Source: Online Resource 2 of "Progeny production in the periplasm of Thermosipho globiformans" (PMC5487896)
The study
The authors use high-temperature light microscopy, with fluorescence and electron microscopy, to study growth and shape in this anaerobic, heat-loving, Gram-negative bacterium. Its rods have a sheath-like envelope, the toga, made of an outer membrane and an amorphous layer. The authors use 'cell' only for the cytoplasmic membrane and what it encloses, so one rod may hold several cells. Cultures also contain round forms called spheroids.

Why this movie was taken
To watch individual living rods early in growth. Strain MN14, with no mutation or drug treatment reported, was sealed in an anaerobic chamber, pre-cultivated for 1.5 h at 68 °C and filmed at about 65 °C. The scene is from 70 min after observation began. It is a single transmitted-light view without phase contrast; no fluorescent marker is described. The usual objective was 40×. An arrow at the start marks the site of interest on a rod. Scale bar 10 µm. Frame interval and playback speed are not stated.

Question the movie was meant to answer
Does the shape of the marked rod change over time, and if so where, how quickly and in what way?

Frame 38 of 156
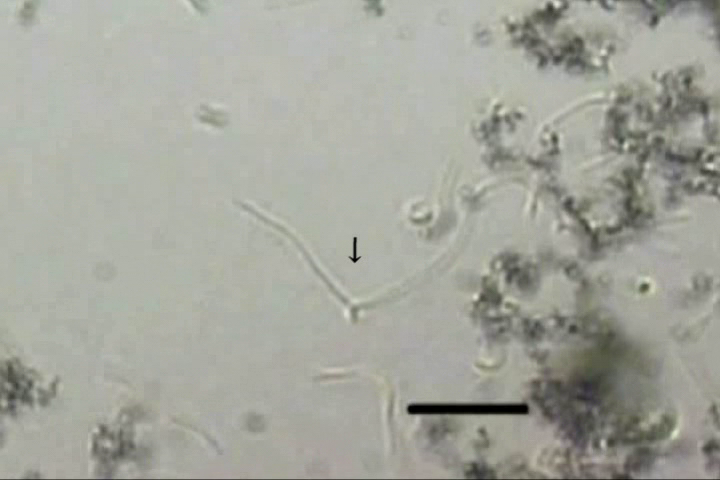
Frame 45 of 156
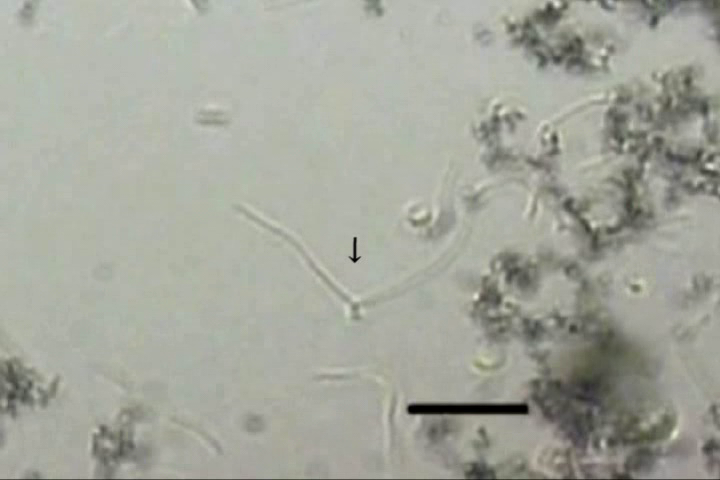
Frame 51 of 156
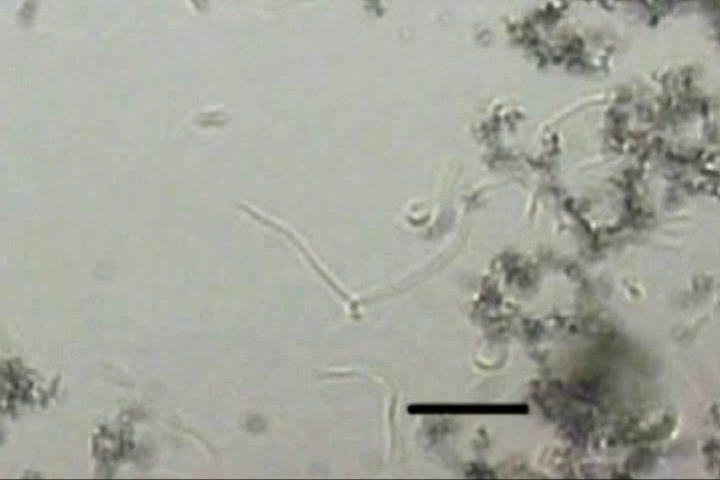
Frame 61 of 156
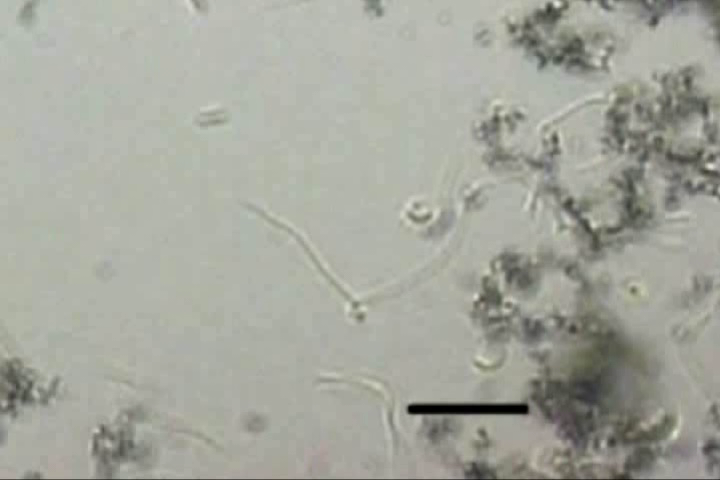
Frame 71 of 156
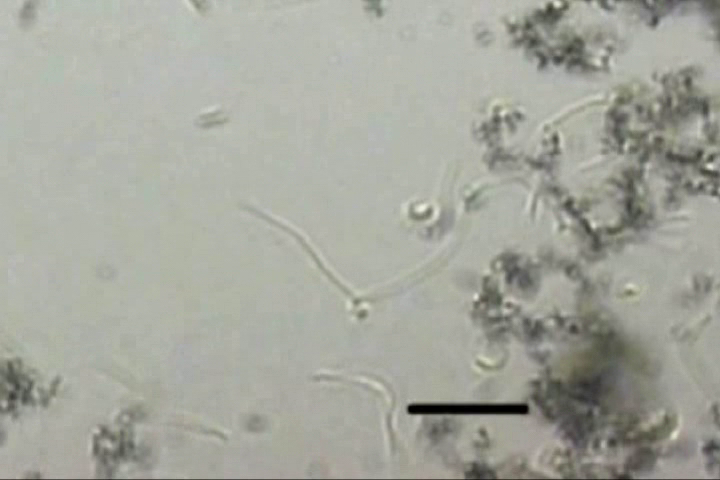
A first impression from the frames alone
One rod slowly builds a round body at its bend: peg, waisted stub, then a growing rimmed sphere. Seen: one compact core at the vertex lengthens into a peg (frames 31-38), gains a waist and a separate outer core (41-51), becomes round by about frame 61, and its core widens from about 0.6 to 1.1 µm by the end. The arms do not swell. The order of forms and steady enlargement are hard to get from focus alone. Established: a membrane without a load-bearing wall tends toward a sphere. Inference: a spheroid or toga bleb forms from a mid-rod bend, where the envelope yields locally, and not only at a pole. The route is gradual, unlike an abrupt balloon.

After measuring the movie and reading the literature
A bent rod swells a balloon at its bend
In one filmed heat-loving bacterium, a small knot at a sharp bend stretches into a stub and rounds up into a roughly 2-micrometre balloon with several dark bodies, the rod-to-spheroid event the authors made this movie to show.

Two tests this finding needs could not be run: there is no membrane or DNA label on this rod, and no frame interval. So the body's nature is inferred, and 'gradual' against 'abrupt' cannot be judged.

Thermosipho globiformans lives inside a loose outer sheath, the toga, and some rods turn into round spheroids early in growth. The first reader saw one bent rod build a round body outside its bend and read it as a gradual mid-rod route to a spheroid.

The observation holds, in one rod. A compact core is already at the vertex in frame 1. It becomes a peg at frames 28-38, gains a waist and second core at 41-51, and is round by about 57-61. The outer core grows from 0.79 to about 1.1 µm, mostly before frame 95, with dips later and falling contrast. The body reaches 2.08 µm below the vertex, from 1.3 µm. Debris stays sharp and nearly still. The reader missed that several dark bodies lie in or beside the balloon.

The explanation is the paper's own. The authors cite this movie for knots that inflate into balloons, followed by a few round cells. Their balloons are about 2 µm wide, and Fig. 1 draws one on the rod's side. A second, nearly straight rod in Online Resource 1 does the same; the other four movies show spheroids already formed. A sharp bend therefore marks the site in 1 of 2 rods, which does not make it a cause.

One detail is absent from the text. The left arm is 13.5-13.7 µm long until frame 24, then shortens from about frame 29, as the peg appears, to 11.8 µm at frame 94. Contrast near the tip does not fall over that span, which argues against tilt; it does fall by frames 144-149, so the late shortening may be tilt. The right arm's end is hidden, so the rod may instead slide past its bend. Online Resource 1's rod also ends as a stub on a round body. This suggests, without showing, that the balloon draws on the rod: one measured arm, about one chance in three.

Outside this species, Listeria and Enterococcus extrude wall-free cells through local wall lesions in similar steps. The finding as given is real and already in the source paper; only the arm shortening deserves a second look.

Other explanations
1) A separate adhering cell or particle, about 5%: against, it stays joined to a vertex that moves about 30 px, splits and grows while debris focus is constant; a local z-shift is not wholly excluded. 2) The knot turning into side view adds to the early peg, about 15%; it does not explain growth from frame 55 to 95. 3) A bleb bounded by cytoplasmic membrane, about 10%: the pixels cannot tell; FM 1-43 staining and TEM of other specimens favour outer membrane. 4) For the arm shortening: tilt of the arm, about 35%. Against, 13.6 to 11.8 µm would need about 30 degrees and several µm of depth, yet tip-end contrast (9-11 µm) is 17-21 in frames 4-24 and 24 at frame 94; for, that contrast falls to 12-13 by frames 144-149, so the late part may be tilt. Sliding of the rod past the bend into the right arm, or general recoil on loss of tension, about 25%: the right arm's end is hidden by debris and was not measured.

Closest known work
PMC5487896 (opened): the source paper; same event and movie; left as new are only the stage measurements, the bend, and the arm shortening. PMC9981463 (opened): Listeria and Enterococcus membranes extrude through local wall lesions, fill, then separate, within seconds; similar geometry, but enzyme-triggered, Gram-positive, often polar. PMC4244569 (opened): L-forms bleb and make protrusions over tens of minutes; different trigger and stage. PMC3387000 (search result only): toga proteins. Kuwabara 2011 and Kuwabara and Igarashi 2012 not opened. One search for rods that shorten as a bulge grows gave nothing close; a single search is weak evidence of absence.

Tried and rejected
A fixed-window body segmentation lost the body; replaced by moving windows. Arm traces broke on the arrow and failed at frames 14-24, making that rank correlation unreliable; the repeat with the arrow masked worked at all frames. In a check most loss lay between kink and vertex, but the kink is not a fixed mark and its position jumps by about 1 µm, so that location is not claimed. Playback speed from particle motion was too noisy. A control-rod kymograph missed the rod and a fixed-spot size control found no object. A search for bulges at bends gave nothing relevant.

